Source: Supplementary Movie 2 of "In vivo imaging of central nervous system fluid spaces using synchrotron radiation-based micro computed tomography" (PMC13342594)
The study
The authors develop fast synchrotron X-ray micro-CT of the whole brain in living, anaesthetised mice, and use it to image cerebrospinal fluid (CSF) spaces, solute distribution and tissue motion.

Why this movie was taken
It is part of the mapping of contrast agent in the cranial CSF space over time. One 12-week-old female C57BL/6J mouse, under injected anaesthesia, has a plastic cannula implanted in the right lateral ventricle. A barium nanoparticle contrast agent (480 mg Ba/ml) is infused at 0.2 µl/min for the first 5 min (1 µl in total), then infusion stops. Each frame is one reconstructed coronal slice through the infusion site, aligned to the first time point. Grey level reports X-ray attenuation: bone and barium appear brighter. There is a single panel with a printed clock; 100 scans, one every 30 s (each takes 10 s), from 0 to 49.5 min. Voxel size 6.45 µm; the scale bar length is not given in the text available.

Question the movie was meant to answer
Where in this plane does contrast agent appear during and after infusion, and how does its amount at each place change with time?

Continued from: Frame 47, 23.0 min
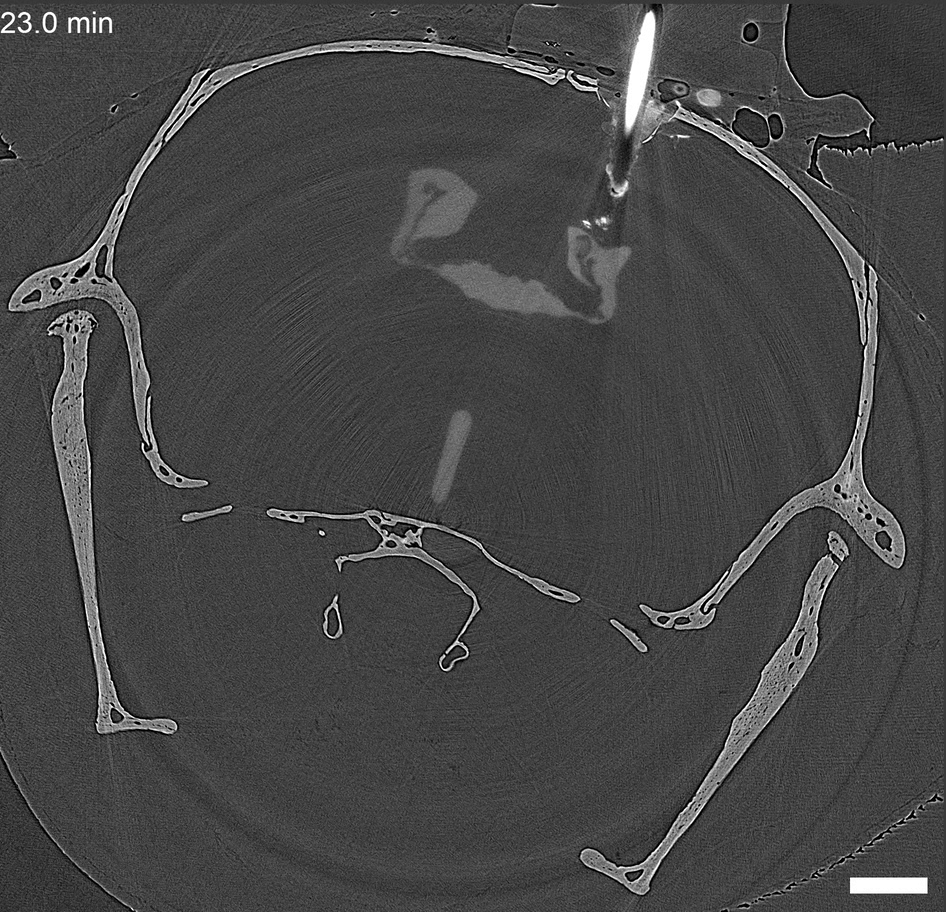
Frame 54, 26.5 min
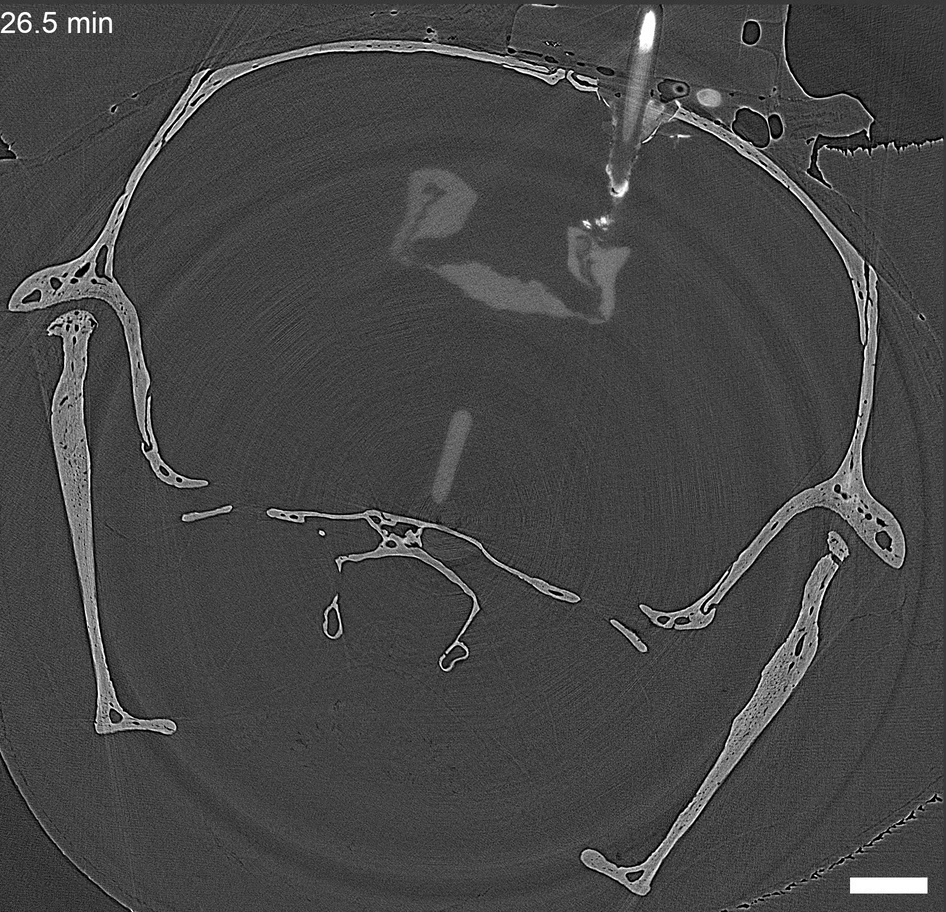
The cannula is exchanging its dense barium for dilute fluid while the ventricles continue their slow, shared loss. In this plane the deep end of the dense column holds its place until 25.0 min, then retreats outward past the skull within about two minutes, leaving fluid of much lower attenuation, closer to that of ventricular CSF. The companion projection movie of the same animal shows that deeper parts of the column, outside this slice, began withdrawing much earlier, from about 10 min, and that the retreat has now become faster.

CSF is probably refluxing up the cannula, driven by intracranial pressure or a falling pressure in the tubing. Heavy agent sinking out past rising CSF could also clear the lumen. However, neither the injected ventricle nor the third ventricle brightens, so a substantial new delivery seems unlikely. Reflux adds an artificial outlet, so the dimming cannot be assigned wholly to natural CSF turnover.

The dark bands around the track fade as dense barium leaves; this is the artefact lifting, not agent entering brain. The faint patch at the base of the brain survives this lifting, which argues that it is real agent, probably in a basal cistern. Ventricular edges stay sharp and the trapped specks persist.

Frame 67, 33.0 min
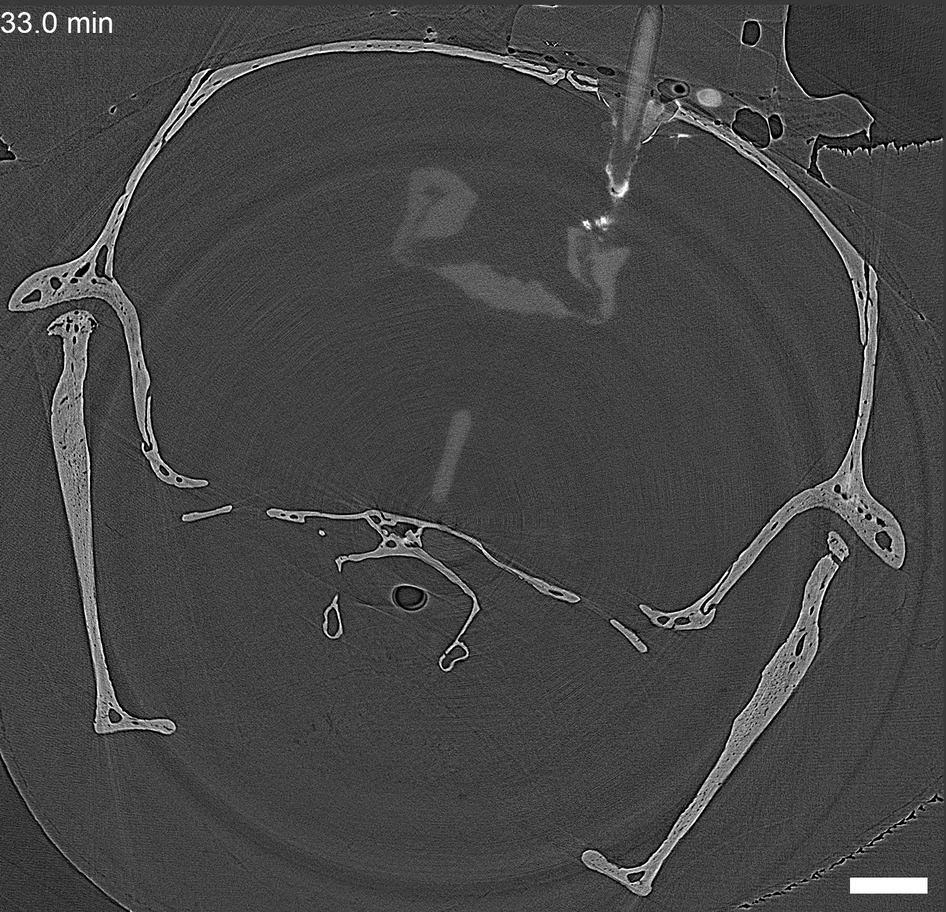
The ventricular system is still losing barium, and no compartment stands out. Both lateral ventricles and the dorsal and ventral third ventricles each lose a little under a third of their signal, with sharp edges. Dilution by new CSF remains the likeliest driver. The ventral third ventricle also narrows a little further, so the ventricles are probably still giving up volume. The dense column in the cannula has receded out of view by 28.5 min, leaving a more dilute lumen. The injected ventricle does not brighten as this happens, which favours reflux over sinking of heavy agent, so the cannula may still be an artificial outlet for CSF.

The faint patch at the base of the brain on the injected side persists. Traces begin to show on the opposite side too, as expected if CSF leaving the fourth ventricle is reaching the basal cisterns.

Separately, the upper airway opens and closes repeatedly. A gas-filled space, probably the nasopharynx, shows briefly and blurred at 28.0 min and is gone at 28.5. It reopens blurred at 29.0, stays open from 29.5 to 31.5, is only faintly outlined at 32.0, absent at 32.5 and small but distinct at 33.0. Moving gas and mucus, or changes in pharyngeal wall tone, could explain this; motion during a 10 s scan causes the double or swirled outlines. The ventricles show no matching shift.

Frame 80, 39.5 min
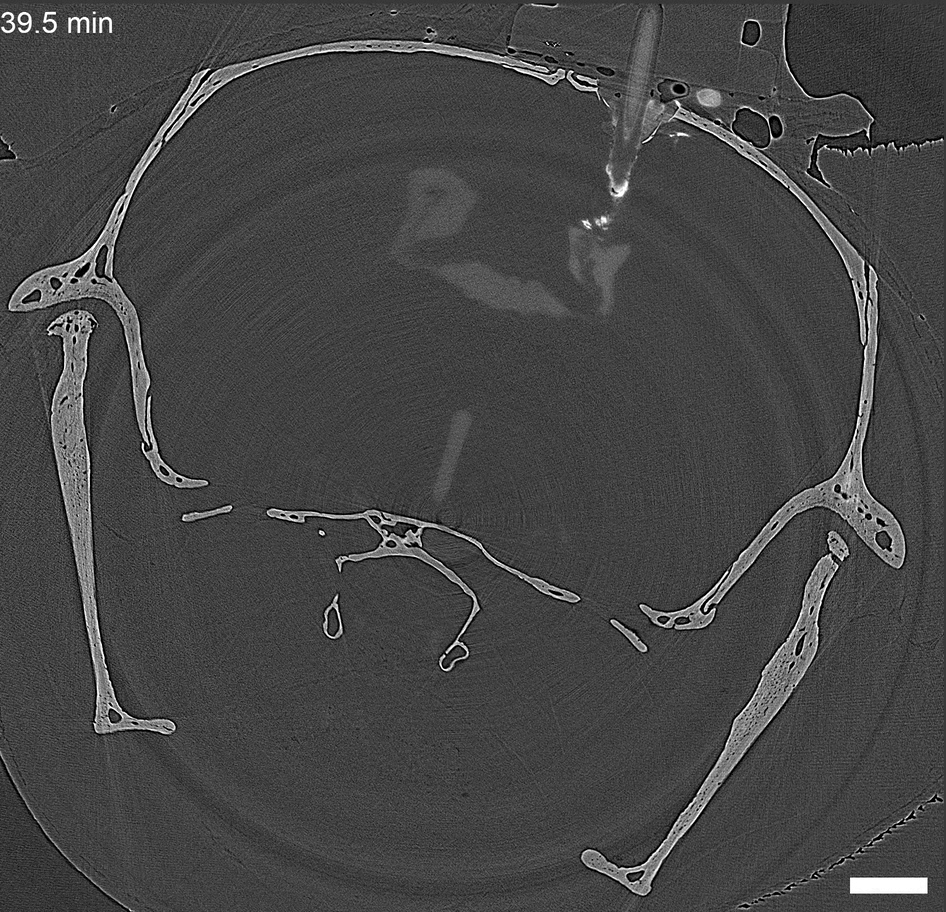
The ventricles keep losing barium at similar fractional rates, roughly 15 to 25% over this interval. The opposite lateral ventricle is fainter than the dorsal third ventricle, but it already was at 33.0; the two dim in step. The injected lateral ventricle loses agent slowest. No clear upstream-first order appears, so flushing by new choroid plexus CSF, continued exchange between chambers and loss up the cannula probably act together.

The thin curved link from the injected ventricle to the midline fades much faster than the chambers it joins and is barely visible by 39.5. The ventral third ventricle, whose tracer still outlines it sharply, is narrower while keeping its height, so the slit is probably closing too as the ventricles lose volume. From about 34 to 36 min the presumed choroid plexus in the far ventricle changes from a thin stalk with a curled end to a broader bar reaching toward the medial corner, probably by moving; a slight shift of the slice is an alternative.

Agent is now detectable outside the ventricles on both sides. Faint matching patches lie beneath the brain, probably in the basal cisterns, and another appears outside the skull beside the nasopharynx. In mice, CSF drains to a lymphatic plexus there (PMC10808075), so outflow is the likely reading, though local airway changes are possible. The airway gas is gone by 33.5 min.

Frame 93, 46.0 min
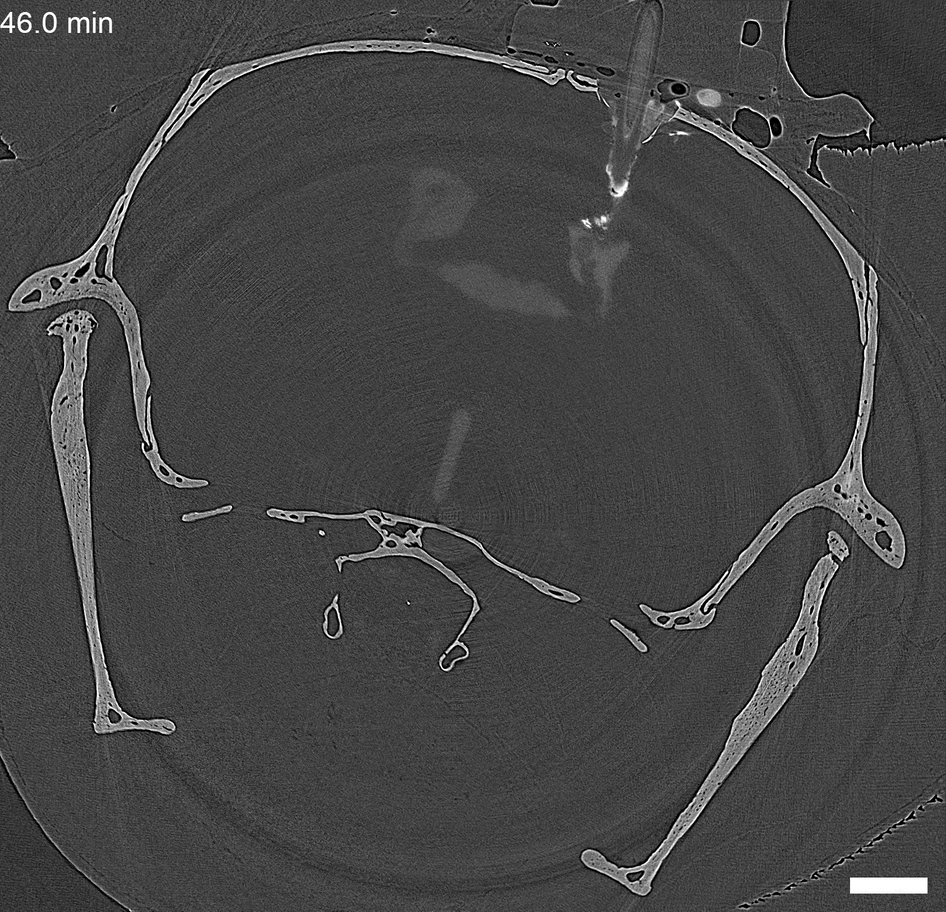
The lateral and dorsal third ventricles keep clearing barium together, each losing about a fifth since 39.5 min. The ventral third ventricle now lags, losing less than a tenth, so it stands out better. It may still be supplied from the chambers above, or heavy agent may be settling there. The lateral limbs and curved links fade fastest, and the far ventricle's link is only slightly denser than brain.

The ventricles are also losing volume. The ventral third ventricle is visibly slimmer, both walls having moved inward while its upper and lower ends stay put, and the injected limb has thinned. The fluid in the cannula becomes less dense, as expected if progressively more dilute CSF is entering it, so drainage through the cannula could explain both. Falling contrast alone should not narrow a sharply bordered space.

Tracer export is clearer. The faint patches beneath both sides of the brain persist, and two outside the skull, under its base and beside the nasopharynx, grow denser while the ventricles fade. This fits CSF passing from the basal cisterns toward extracranial lymphatics, as traced in other mice (PMC8855808, PMC10808075), although one slice cannot show the path. Surrounding brain gains no halo, and the trapped specks persist.

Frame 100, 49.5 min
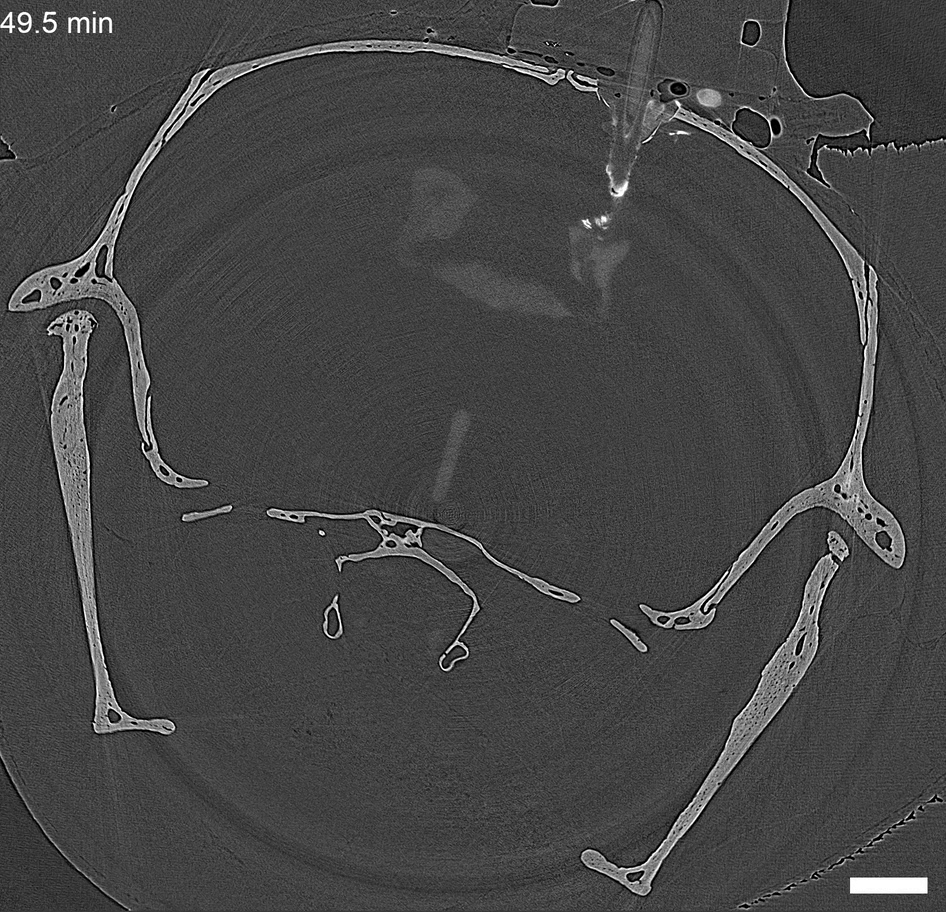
The ventricular system is still diluting its barium, but slowly, and the change over these 3.5 minutes is small. Both lateral ventricles and the dorsal third ventricle fade by a little under a tenth, with the opposite lateral ventricle faintest, though its curled outline can be made out. The ventral third ventricle hardly changes. It is now more than a quarter narrower than during the infusion, so ventricular volume as well as tracer has been lost. Cannula fluid looks marginally more dilute, in keeping with reflux, which probably contributes to both losses.

Some 44 minutes after the programmed stop, agent still marks every ventricle it entered in this plane, so clearance is much slower than the initial spread. Infusion probably powered that spread, leaving secretion, mixing and drainage to remove the rest. The ventricles keep sharp borders without visible tissue uptake.

Faint agent also remains in probable basal cisterns on both sides and in patches outside the skull around the nasopharynx. These are weak enough to be missed in a single scan. They suggest that tracer left through the fourth ventricle, outside this slice, and had begun to leave the skull.

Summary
Infused barium traced the CSF spaces of this brain plane. The cannula lumen filled by 1.5 min, and agent marked the injected lateral ventricle by 2.0, the probable dorsal third ventricle by 3.0, and the probable opposite lateral and ventral third ventricles by about 4.0. This spread was far too fast for nanoparticle diffusion. Infusion-driven flow and pulsatile mixing probably carried agent through the foramina, even against normal outflow into the far ventricle. The injected side gained agent until about 9 min, despite the programmed stop at 5. It then lost agent while the far side gained, and levels differed only modestly by 16.5. From then all compartments dimmed at similar fractional rates, the ventral third ventricle slowing after about 40 min. The ventricles also narrowed steadily after about 9 min. Dense barium withdrew up the cannula, leaving this plane from 25 to 28.5 min but starting deeper at about 10 in the companion projection movie, probably by CSF reflux. Faint agent appeared beneath the brain and later outside the skull base, probably through normal CSF outflow. Agent remained at 49.5 min.

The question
The movie answers this clearly for where and when agent appears in the ventricles of this plane, and partly for amount. Agent enters the injected lateral ventricle, the midline sheet, the opposite ventricle and the ventral midline band (2.0–5.0 min). The injected side peaks near 9.0, the dorsal third ventricle near 10, and the opposite and ventral third ventricles near 14. Between 33 and 48.5 the opposite ventricle keeps about 55% of its signal, the dorsal third 58%, the injected side 64% and the ventral third 71%. Weak signal, visible by averaging scans, appears in a probable basal cistern on the injected side by about 20, on the other side by about 39, and outside the skull near the nasopharynx from about 39. None is evident in brain tissue. Grey levels are uncalibrated, artefacts surround dense barium, and one slice cannot give total amounts or show the aqueduct and fourth ventricle.

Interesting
1. The ventricles narrow while tracer falls. The ventral third ventricle loses over a quarter of its width, and the curved links fade faster than the chambers they join. Onset near 9–10 min coincides with the end of delivery and the start of withdrawal up the cannula, so release of infusion volume and reflux may be the cause. Confidence in the narrowing is high, in the cause moderate. Compare with a cannula sealed after infusion while recording intracranial pressure.
2. Agent reaches probable basal cisterns on both sides and then patches around the nasopharynx, matching CSF routes known in mice (PMC8855808, PMC10808075). Confidence in the bilateral basal signal is moderate to high, in lymphatic outflow low to moderate, because the airway also changed. Trace the patches through the full volumes and label lymphatics.
3. The presumed choroid plexus seems to move. The far ventricle's thin stalk with a curled end (16.5) becomes a broader bar, with the main change from 34 to 36 min. Another mouse in this study shows slow, non-periodic plexus movement. A small slice shift and lower contrast are alternatives; confidence is moderate. Segment the plexus in the full volumes.

